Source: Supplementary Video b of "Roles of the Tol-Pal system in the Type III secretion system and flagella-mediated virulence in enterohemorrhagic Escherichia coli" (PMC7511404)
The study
The authors delete genes of the Tol-Pal system, a protein complex spanning the inner membrane, periplasm and outer membrane of gram-negative bacteria, in enterohemorrhagic E. coli (EHEC) O157:H7. They compare the mutants with the wild-type parent in several traits linked to disease, including motility.

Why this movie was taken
It is one of three videos (a to c) of bacteria in liquid culture, to go with motility tests on soft agar. The paper does not say which strain is in which video; from the order in the text, b is probably the tolB deletion mutant, with a the wild-type parent and c the pal deletion mutant. Bacteria were grown to late logarithmic phase in LB medium and filmed by phase contrast with a 100× objective. There is no fluorescent marker; the brown background is the colour of the image. Single panel, 166 frames; the frame interval is not stated and no clock is printed. Printed scale bar 20.0 µm.

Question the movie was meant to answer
How, if at all, do individual bacteria of this strain move in liquid medium?

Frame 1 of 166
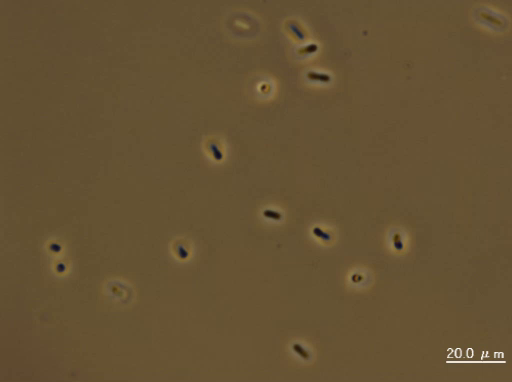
These are enterohemorrhagic E. coli suspended in liquid, probably the tolB mutant. The Tol-Pal system couples the envelope layers: in the inner membrane TolQ and TolR use the proton motive force to drive TolA, which spans the periplasm, where TolB works with Pal, a lipoprotein anchored in the outer membrane. In E. coli it gathers at the division site and helps the outer membrane constrict with the rest of the envelope. Swimming draws on the same membrane energy: protons passing through MotA/MotB stators, relatives of TolQ/TolR, turn flagellar motors, whose filaments bundle for runs and splay for tumbles. The movie asks whether this strain still swims, or only drifts and jiggles by Brownian motion.

About fifteen cells are sparse and mostly single, without long chains or clumps. A few rods are waisted at midcell, probably caught in division. Cells float at many tilts and depths: some lie flat and sharp, some have one pole in focus, some stand nearly end-on as dots, and some are blurred out of the focal plane. So many are probably free of the glass and able to move. Flagella are too thin for phase contrast, and a single frame cannot show swimming; displacement along the cell's axis will be the test.

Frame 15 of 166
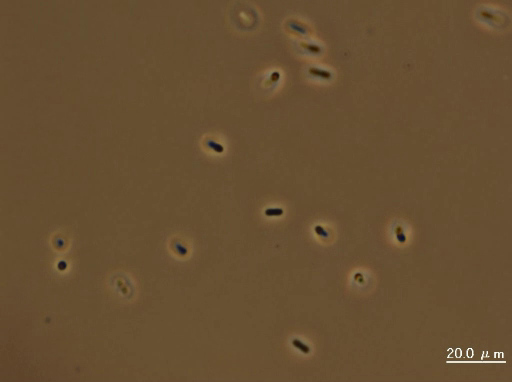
The cells are turning and tilting in place, but none has swum off. An upright cell near the top tips over, so its body now extends obliquely out of focus. A rod at centre swings about 20° to lie level, and the waisted rod above it turns by a similar amount or more. These independent rotations confirm that many cells float free of the glass, as suspected.

Cell centres shift only about 1–3 µm, roughly a body length or less. Most move in the same direction, whichever way their long axes point, which fits slow liquid drift plus rotational Brownian motion better than flagellar propulsion. A bundle driving a run would push a cell along its own axis, past its neighbours. Weak or uncoordinated flagellar rotation could still add some wobble.

The cells look frozen until about frame 8, without even thermal jiggle, so that stretch is probably a repeated still. With so few moving frames and an unknown interval, lost motility is only a leaning.

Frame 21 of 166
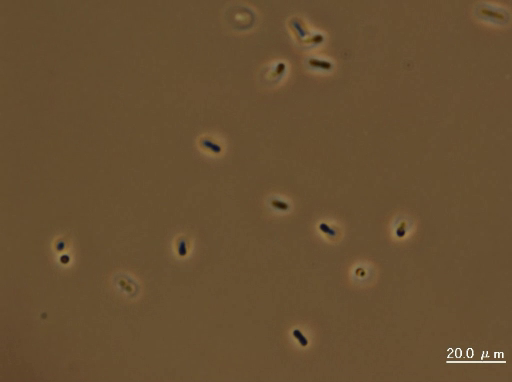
The cells are still tumbling without travelling, as expected of rods pushed by thermal collisions in slowly drifting liquid. A rod left of centre swings about 45° to stand nearly upright, yet its midpoint hardly moves. The rod beneath the top pair steepens, then turns back, the reversing wander of rotational diffusion. The centre rod shifts about 3 µm largely sideways to its long axis while tilting out of focus; a flagellar bundle would push it lengthwise.

Several other cells move 2–3 µm the same way, and a small suspended particle roughly follows, which supports drift. A few depart from it, including one of the two far-left cells, as diffusion or flow differing with depth would allow.

If these turns are thermal, they also act as a rough clock. Most cells turn only about 5–30°, and the one 45° swing is in a tilted rod, whose projected axis turns easily, so this stretch probably lasts well under a second. A typical swimming E. coli would still cover roughly 10 µm. None approaches that, so the case against running strengthens, though weak flagellar rotation remains possible.

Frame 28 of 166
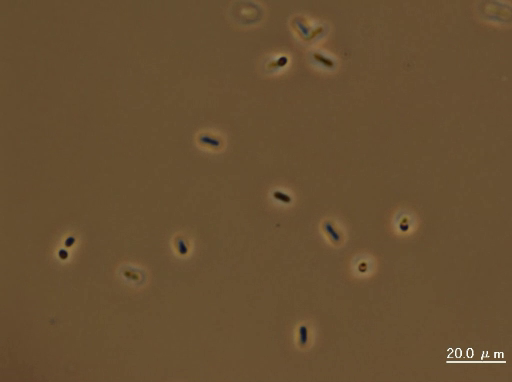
The cells keep reorienting without running, as passive rods would in slowly drifting liquid. The lowest rod swings about 40° to stand upright while its midpoint moves only about 1–2 µm. The rod below the top pair steepens, then turns partly back. The centre rod again shifts nearly 3 µm, mostly sideways to its axis, which a flagellar bundle would not produce.

Many cells move 1–4 µm the same way, but the small suspended particle now goes partly against them and fades from focus. It is therefore weaker evidence for uniform drift than I suggested; faster diffusion or flow differing with depth could explain it.

The line between the two bodies at far left turns about 45° while they stay nearly 5 µm apart, as a joined pair of daughters might. But they stood 7–8 µm apart at frame 15, too far for two halves of one dividing cell, so they are probably separate cells that happen to lie close together.

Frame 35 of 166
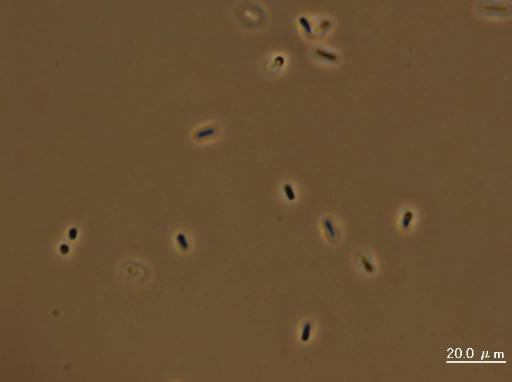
The cells are still being turned and carried by the liquid rather than driving themselves through it. Two neighbours now rotate in opposite senses: the waisted rod swings about 35° one way while the centre rod turns about 40° the other, so thermal collisions acting on each cell explain this better than a shared swirl of flow. One end-on cell at lower right tips over into an oblique rod, confirming that it floats free.

Most cells shift about 1–3 µm roughly the same way, and two small suspended particles move 2–3 µm with them, restoring support for drift. Relative to that drift, the waisted rod slips about 2 µm along its axis. Rods diffuse more easily lengthwise, so this need not be propulsion, though feeble thrust cannot be excluded.

The far-left cells widen from nearly 5 to about 6 µm, as two separate cells jostled independently would.

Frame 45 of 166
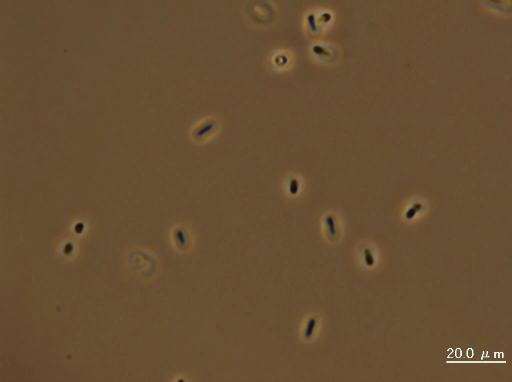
The cells are still reorienting passively in the drifting liquid, and none makes a run. Several turns reverse: the rod at lower right swings about 20° toward lying level, then back past its starting angle to stand steep, and the lowest rod leans over, straightens, then leans again. Changing thermal torques explain such backtracking. The cell near the top that tipped over earlier is now almost end-on.

Most cells shift 1–4 µm along the earlier drift, and three suspended particles move about 2–5 µm the same way. Since these particles cannot swim, the cells' travel needs no flagellar thrust.

The far-left cells move apart from about 6 to nearly 8 µm and tilt differently, again as separate cells. The cell at right turns about 30° and tilts flatter, revealing two lobes with a waist. It is probably dividing, though one waisted cell says nothing about Tol-Pal loss.

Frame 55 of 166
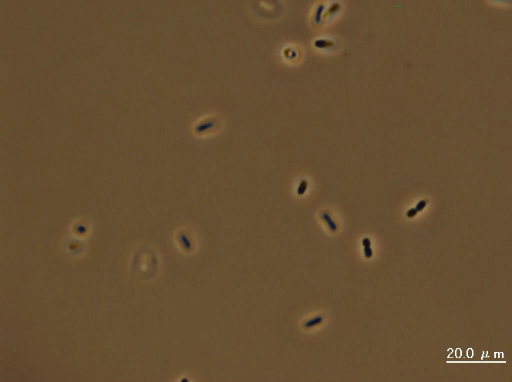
The cells remain passive passengers: liquid drift carries them while thermal collisions turn them, and no run begins. Most move about 1–4 µm with the earlier drift, and one suspended particle goes about 2–3 µm the same way. The centre cell slides nearly 3 µm mostly across its axis, and the lowest rod leans over, swings partly back, then leans further, about 45° in all.

A rod left of centre slips about 2 µm along its axis and partly against the drift. Lengthwise diffusion or flow differing with depth could do this, so it is at most a hint of weak thrust. The far-left neighbours draw back to about 6 µm apart as one fades from focus, supporting separate cells.

The cell at lower right tips flat and shows two lobes with a deep waist, as the cell at right now does more clearly. Both are probably dividing late in septation, so growth seems to continue without visible swimming. Tol-Pal loss could prolong this stage, but late-log wild-type cells pass through it too.

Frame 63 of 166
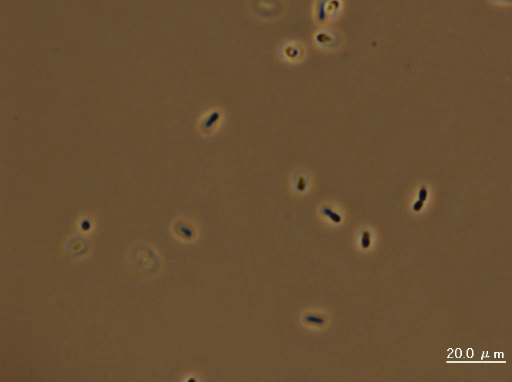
The cells are still being turned and carried rather than swimming. The lowest rod swings back through about 30–35°, undoing much of its earlier lean, while the upright dividing cell tips one lobe out of focus and the centre rod also tilts. Most cells shift roughly 1–3.5 µm in a broadly shared direction. Two suspended particles barely follow, so they support drift less well here; different depths or their own diffusion could explain the mismatch.

The rod above and left of centre deserves scrutiny: it moves about 3 µm roughly along its axis while turning some 25–30°. Only about half of that exceeds its neighbours' motion, and it advances gradually, so lengthwise diffusion suffices, although weak thrust remains possible.

At right, the dividing cell turns about 30° with its two lobes slightly out of line, suggesting a narrow, perhaps flexible junction late in septation. The rod between it and the centre cell also shows a clearer waist, probably division exposed by rotation rather than new constriction.

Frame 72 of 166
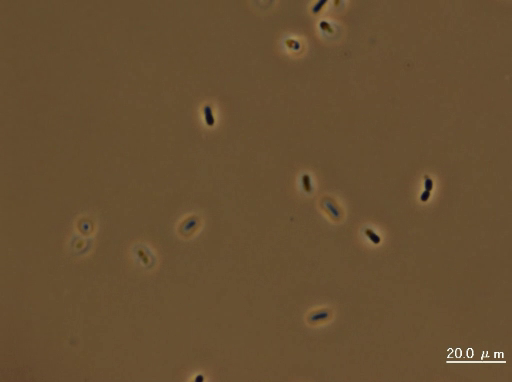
The cells go on turning independently without swimming, as thermal collisions would make them do. The rod left of centre swings about 65–70° while travelling less than 3 µm, and the upright dividing cell at lower right turns about 45°. The centre rod rocks back and forth while shifting about 2 µm, mostly across its axis.

The rod above and left of centre, suspected earlier of weak thrust, now turns steadily through about 50° but moves only 1–2 µm, and not along its original axis. This weakens the thrust reading. The dividing cell at right moves farther, about 4 µm and partly along its axis, but a differently oriented cell near the top goes about as far, so drift could carry both.

The far-left neighbours barely move, probably because flow differs with depth. The right-hand cell's lobes stay joined at their deep waist, so separation is incomplete; this short stretch cannot show whether it is delayed.

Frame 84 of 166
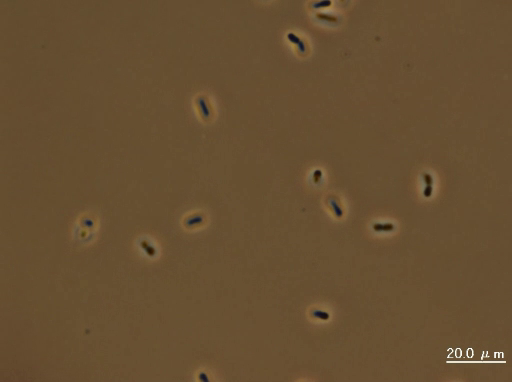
The liquid still carries these cells while thermal collisions turn them, and none begins a run. The two longest passive journeys, about 5–6 µm, belong to suspended particles, and many cells follow the same direction for 1–5 µm, restoring particles as support for drift. The lowest rod steepens, swings back through level and tilts the other way, the reversing wander of rotational diffusion.

The rod above and left of centre goes about 3 µm roughly along its axis, partly against the drift. Allowing for that drift, much of its slip is sideways, so thrust is not required, though drift may vary with depth.

The nearly end-on cell near the top tips flat, exposing two lobes joined at an angle; with the cells at right and lower right, at least three now look late in septation. Such frequent deep waists would fit slowed outer-membrane constriction after Tol-Pal loss, but only a wild-type count could show an excess. The far-left neighbours close to about 4 µm, probably drifting independently.

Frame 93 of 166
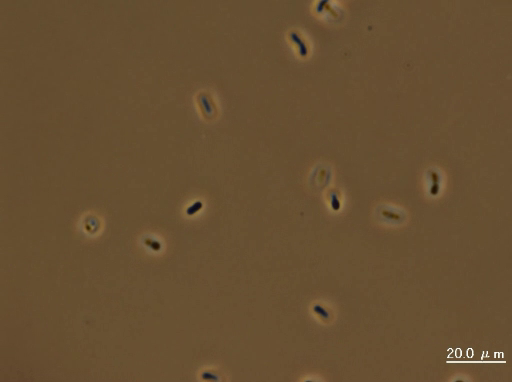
Drift and thermal collisions still account for the cells' motion, and none begins a run. The two that travel farthest move mostly sideways: the dividing cell at lower right goes about 5 µm, rocking one way and then the other as it fades from focus, and the rod left of centre goes about 4 µm across its axis. A flagellar bundle would push them lengthwise. Two suspended particles cover about 3 and 4 µm in broadly the same upward direction, while another lags or moves back, as its own diffusion or depth-dependent flow would allow.

The dividing cell at right turns about 25–30° and returns. Its deep waist becomes less distinct and then clear again, so changing tilt rather than new constriction explains the difference.

The far-left bodies close from about 4 to under 2 µm within one shared halo, one dark and one pale. They are too far apart at other times to be joined halves, so these are probably two cells at different depths, now overlapping along the line of sight.

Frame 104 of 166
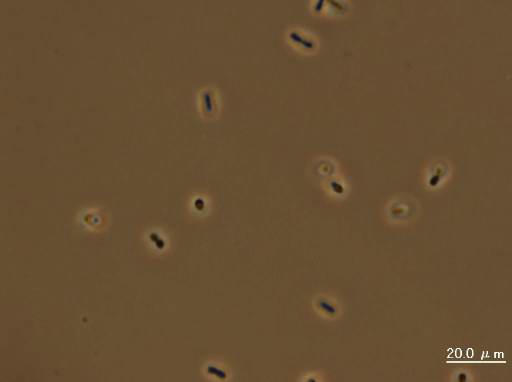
The cells still turn on thermal collisions while slow drift carries them, and none runs. The rod left of centre tips from lying flat to nearly end-on within about six frames, then stays there, its midpoint moving only about 2 µm. Most cells shift roughly 1–3 µm in a shared direction regardless of orientation, and the rod below centre goes 2–3 µm mostly across its axis, which a flagellar bundle would not produce.

The sharper of two close neighbours right of centre goes about 5 µm, largely lengthwise. Its neighbour covers about 2 µm the same way, and its own tilting shifts which pole is in focus, so weak thrust is possible but unnecessary.

The dividing cell near the top turns about 35–40°, and its two lobes, angled before, now look nearly aligned, suggesting a narrow, flexible junction or a changed tilt. The cell just below the end-on rod also shows two deeply waisted lobes, adding another probable late septation. The far-left cells, still overlapping at different depths, part to about 3 µm.

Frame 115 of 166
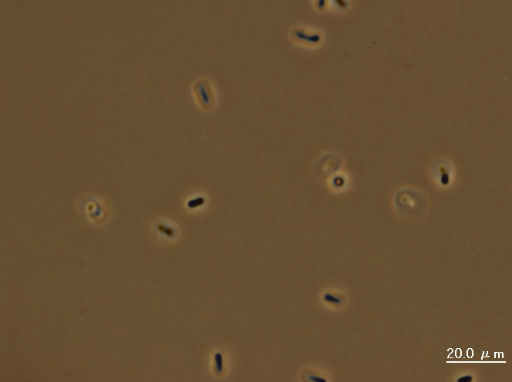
The cells still behave as passive rods, carried by the drifting liquid and turned by thermal collisions, with no run. The rod left of centre, end-on until about frame 109, tips back to lie nearly flat within a few frames while its midpoint moves only about 1 µm. The sharper of the two close neighbours right of centre does the opposite, standing up end-on, and the lower-left rod, a newcomer that drifted in over the lower edge, swings about 60° to upright.

Most cells shift roughly 2–4 µm in a broadly shared direction. The two-lobed cell below the left-of-centre rod goes farthest, about 4–5 µm, almost square to its starting axis, and the rod below centre also moves mostly sideways; a flagellar bundle would push them lengthwise. The upper-left rod does go 2–3 µm nearly along its axis, but drift of that size needs no thrust.

The dividing cell near the top bends again at its waist after looking nearly straight, which favours a narrow, flexible junction, although tilt could contribute. Its lobes remain joined.

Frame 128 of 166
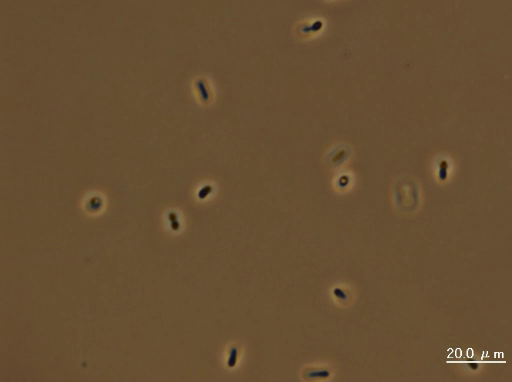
The liquid still carries these cells as passengers while thermal collisions turn them, and none runs. The clearest case is two neighbours left of centre: the single rod and the two-lobed cell below it each travel 4–5 µm on nearly parallel paths, although their long axes start apart and the two-lobed cell swings about 50° on the way. The lower-left rod goes about 5 µm nearly square to its axis, and a suspended particle drifts several micrometres in a similar direction. A flagellar bundle would instead send each cell along its own axis.

The end-on cell right of centre tips over by frame 121, then stands up again by frame 128 with little net displacement, as reversing rotational diffusion would allow.

The two-lobed cell and the dividing cell at right show their waists clearly as they tilt into focus, with lobes still joined. The far-left cells overlap almost completely in one compact halo, as one passes the other at a different depth.

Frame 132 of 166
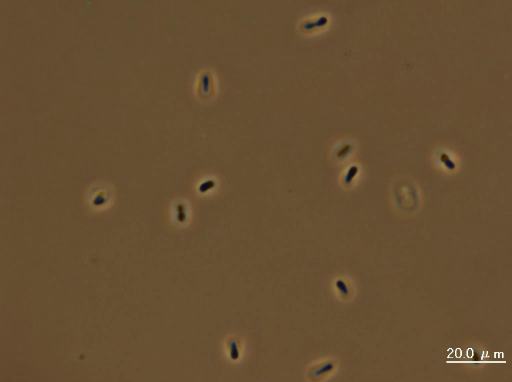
The drifting liquid still carries these cells together while thermal collisions turn them separately, and none runs. About ten cells at different orientations move 2–4 µm in much the same direction, with a large share of that in the first step, almost in unison. Flagellar motors on separate cells would not start together, so a brief surge of flow, a small jolt to the sample or uneven frame timing is likelier; the cells turn only an ordinary amount in that step, which argues against a long gap in time. The strongly blurred cell beside the right-hand dividing cell is the dividing cell formerly at lower right, which drifted here as it left the focal plane and still shows two lobes. It now shifts under 2 µm, partly against the others, as flow or diffusion at another depth would allow.

The end-on cell right of centre stays upright for a frame or two, then tips nearly flat within about two more. Its 3–4 µm shift only modestly exceeds its neighbours', so it need not be thrusting. The dividing cell at right turns about 40°, and the top dividing cell levels to show both lobes; their waists still hold.

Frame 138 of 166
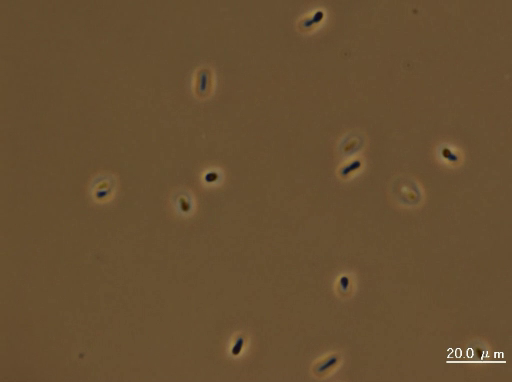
Drift still carries these cells while thermal collisions turn them, and none runs. The two neighbours left of centre again travel together, each about 3–3.5 µm: their long axes lie roughly 65–100° apart, yet both move in one direction that falls between those axes and follows neither, while the single rod tilts toward end-on. One shared current explains both paths; flagellar thrust would send the cells in different directions. Most others shift 1–3 µm the same way. The lower-left rod and the sharper of the pair right of centre each turn about 30°, while the rod below centre tips upright.

The strongly blurred dividing cell moves only about 1 µm, yet its axis swings from upright to oblique, as a cell floating free at another depth would.

The far-left cells show again as two bodies in one halo, the darker now below the paler, so they have exchanged places in projection; two cells drifting past each other at different depths would do this. The top dividing cell bends at its waist again, still unseparated.

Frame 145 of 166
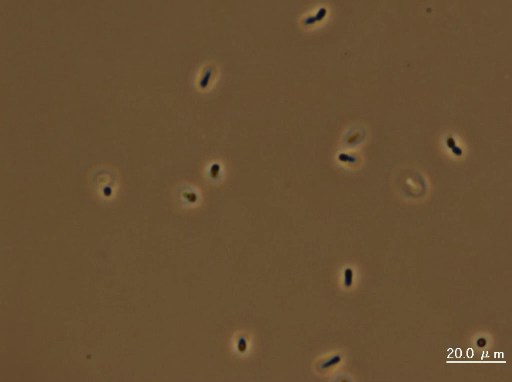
The liquid still carries these cells while thermal collisions turn them, and none runs. The sharper of the close pair right of centre travels nearly 4 µm almost square to its starting axis while swinging about 45°, and most others go 1.5–3 µm in a broadly similar direction. The two neighbours left of centre keep moving together, yet each turns through a large angle, the single rod passing through end-on.

The strongly blurred dividing cell now moves about 2 µm with its neighbours and turns back and forth, floating free outside the focal plane. Two suspended particles instead drift about 2 and 5 µm more sideways than the cells, as flow differing with depth would allow, so they do not confirm the cells' direction here.

The right-hand dividing cell tips flat, its lobes still joined. The far-left cells part to about 4 µm, the paler one now well out of focus, which fits separate cells at different depths.

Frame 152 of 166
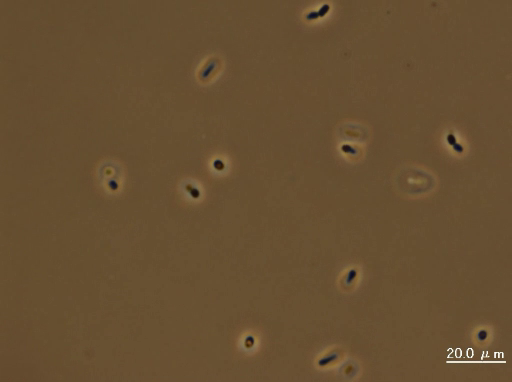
Liquid drift still carries these cells while thermal collisions turn them, and none runs. The clearest comparison is between two cells that each move about 3 µm in a similar direction: the upper-left rod goes nearly along its axis, which alone could suggest thrust, but the sharper cell of the close pair goes largely across its own. Drift explains both. The rod now lowest, another newcomer over the lower edge, shifts only about 1–2 µm, partly against the others, while a blurred cell drifts into view beside it, as diffusion or flow differing with depth would allow.

Turning remains independent of travel. The single rod left of centre first lies flatter, then tips end-on by frame 150 while moving only about 2 µm, and the rod below centre turns about 25–30° almost in place.

The far-left cells move about 3 µm together with their spacing little changed, as shared drift would do for separate neighbours. The right and top dividing cells remain unseparated.

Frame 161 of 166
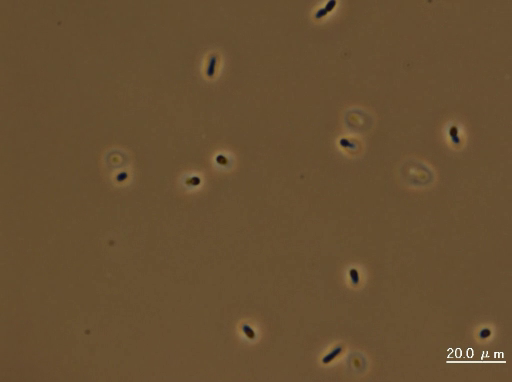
Slow drift still carries these cells while thermal collisions turn them, and none runs. Particles that cannot swim move in much the same general direction: one lower left goes about 7 µm, farther than any cell followed here, and two others 2–3 µm, matching the 2–4 µm of many cells. The two-lobed cell left of centre goes about 3–4 µm while swinging some 40–50°, ending nearly square to its path, where a flagellar bundle would have pushed it lengthwise.

The rod below centre turns steadily through upright by about 45°, yet its midpoint moves only about 1 µm. The lowest rod instead steepens, swings partly back and steepens again. Both a persistent and a reversing turn can come from rotational diffusion.

The far-left cells spread from about 5 to 6 µm, and the lower one now appears as a short rod whose axis does not point toward its partner, as expected of separate cells. The top dividing cell straightens, its lobes still unseparated.

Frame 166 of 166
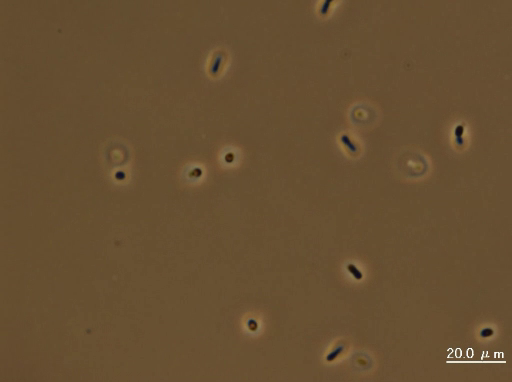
Through the last frames the cells stay passive, carried by drift and turned by thermal collisions, and none has made a run in the whole movie. The lower-left rod tips nearly end-on while moving about 2–3 µm, as does the single rod left of centre. The rod below centre instead turns about 30° and lies flatter, its midpoint shifting under 2 µm. The upper-left rod slides about 1.5 µm mostly across its axis, so this small shift again needs no thrust. One suspended particle moves about 2 µm sideways and another barely moves, so flow differs across the liquid.

The far-left cells part to about 7 µm. The dividing cell at right straightens with its lobes still joined.

These cells evidently do not swim here. In companion video a, probably the wild-type parent, several cells swim straight for 20–40 µm within ten frames, so such runs would have been visible here too. Phase contrast cannot say why they are missing: flagella may be absent, or present with motors not turning or poorly powered.

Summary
Enterohemorrhagic E. coli normally swim when proton-driven motors turn flagella that bundle and push the rod along its axis. Tol-Pal uses the same proton motive force to couple the envelope layers and help the outer membrane constrict at division. The frame interval is unknown, so times here are frame numbers; if the turning is thermal, its pace suggests very roughly 0.1 s per frame.

The cells look frozen until about frame 8, probably a repeated still. From then to frame 166 they turn and tilt independently, often reversing, as free rods do under thermal collisions. Slow liquid drift carries them in a broadly shared direction: those followed throughout travel about 30–50 µm, roughly 0.2–0.3 µm per frame, whichever way their axes point. Suspended particles often drift the same way (frames 45, 84, 161), though some diverge, probably because flow varies with depth. No cell makes a run. Several deeply waisted cells, probably late in division, tilt and bend but stay joined.

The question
These bacteria do not visibly swim; they drift with the liquid and turn by Brownian motion. The movie answers this clearly for the cells in view. No followed cell covers more than about 9 µm in ten frames. Once the shared drift is removed, squared displacement and squared turning angle both grow nearly in proportion to time, and rods wander somewhat more along their axes than across them, as passive rods do. In frames 84–93 and 104–128 cells travel sideways to their axes, and in frames 128–138 two neighbours with different orientations follow similar paths. Feeble thrust is not excluded.

The companion videos supply a comparison. In video a, probably the wild-type parent, several cells swim straight for 20–40 µm within ten frames among many that only drift; in video c, probably the pal mutant, none swims. This fits a motility defect after Tol-Pal loss, but strain labels are inferred, the samples are small, and no complemented strain is shown. The movie cannot show why swimming fails.

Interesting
First, at least four cells show deep waists (frames 45–132), and the top one bends there repeatedly (frames 84–161). This could mean slow outer-membrane constriction, or slow cutting of the septal wall, which Tol-Pal also promotes (PMC7391070). I am fairly sure of the waists, less of the bending because tilt contributes, and unsure of any delay, since video a also contains a deeply waisted cell. Waist counts and membrane-dye time-lapse in wild type, mutant and complemented strain would test it.

Second, no followed cell swims, which suggests a block across the population rather than a few damaged cells. In uropathogenic E. coli, loss of tolB impairs flagellum production and motility without lowering flhD, fliC or motA transcripts (PMC6698795), so missing filaments are a good first guess here. I am fairly sure of the pattern in this small sample, but not its cause. Flagellin blots and flagella staining would show whether filaments exist; tethered-cell assays and membrane-potential dyes would test motor rotation and power.

Third, even in video a many cells only drift, so swimming may be switched on in part of the culture. Tol-Pal loss could then either lower the fraction of swimmers or stop each swimmer. My confidence is low, because the number of swimmers entering from outside the view is unknown. A flagellin reporter or single-cell tracking of many more cells in each strain would separate the two.

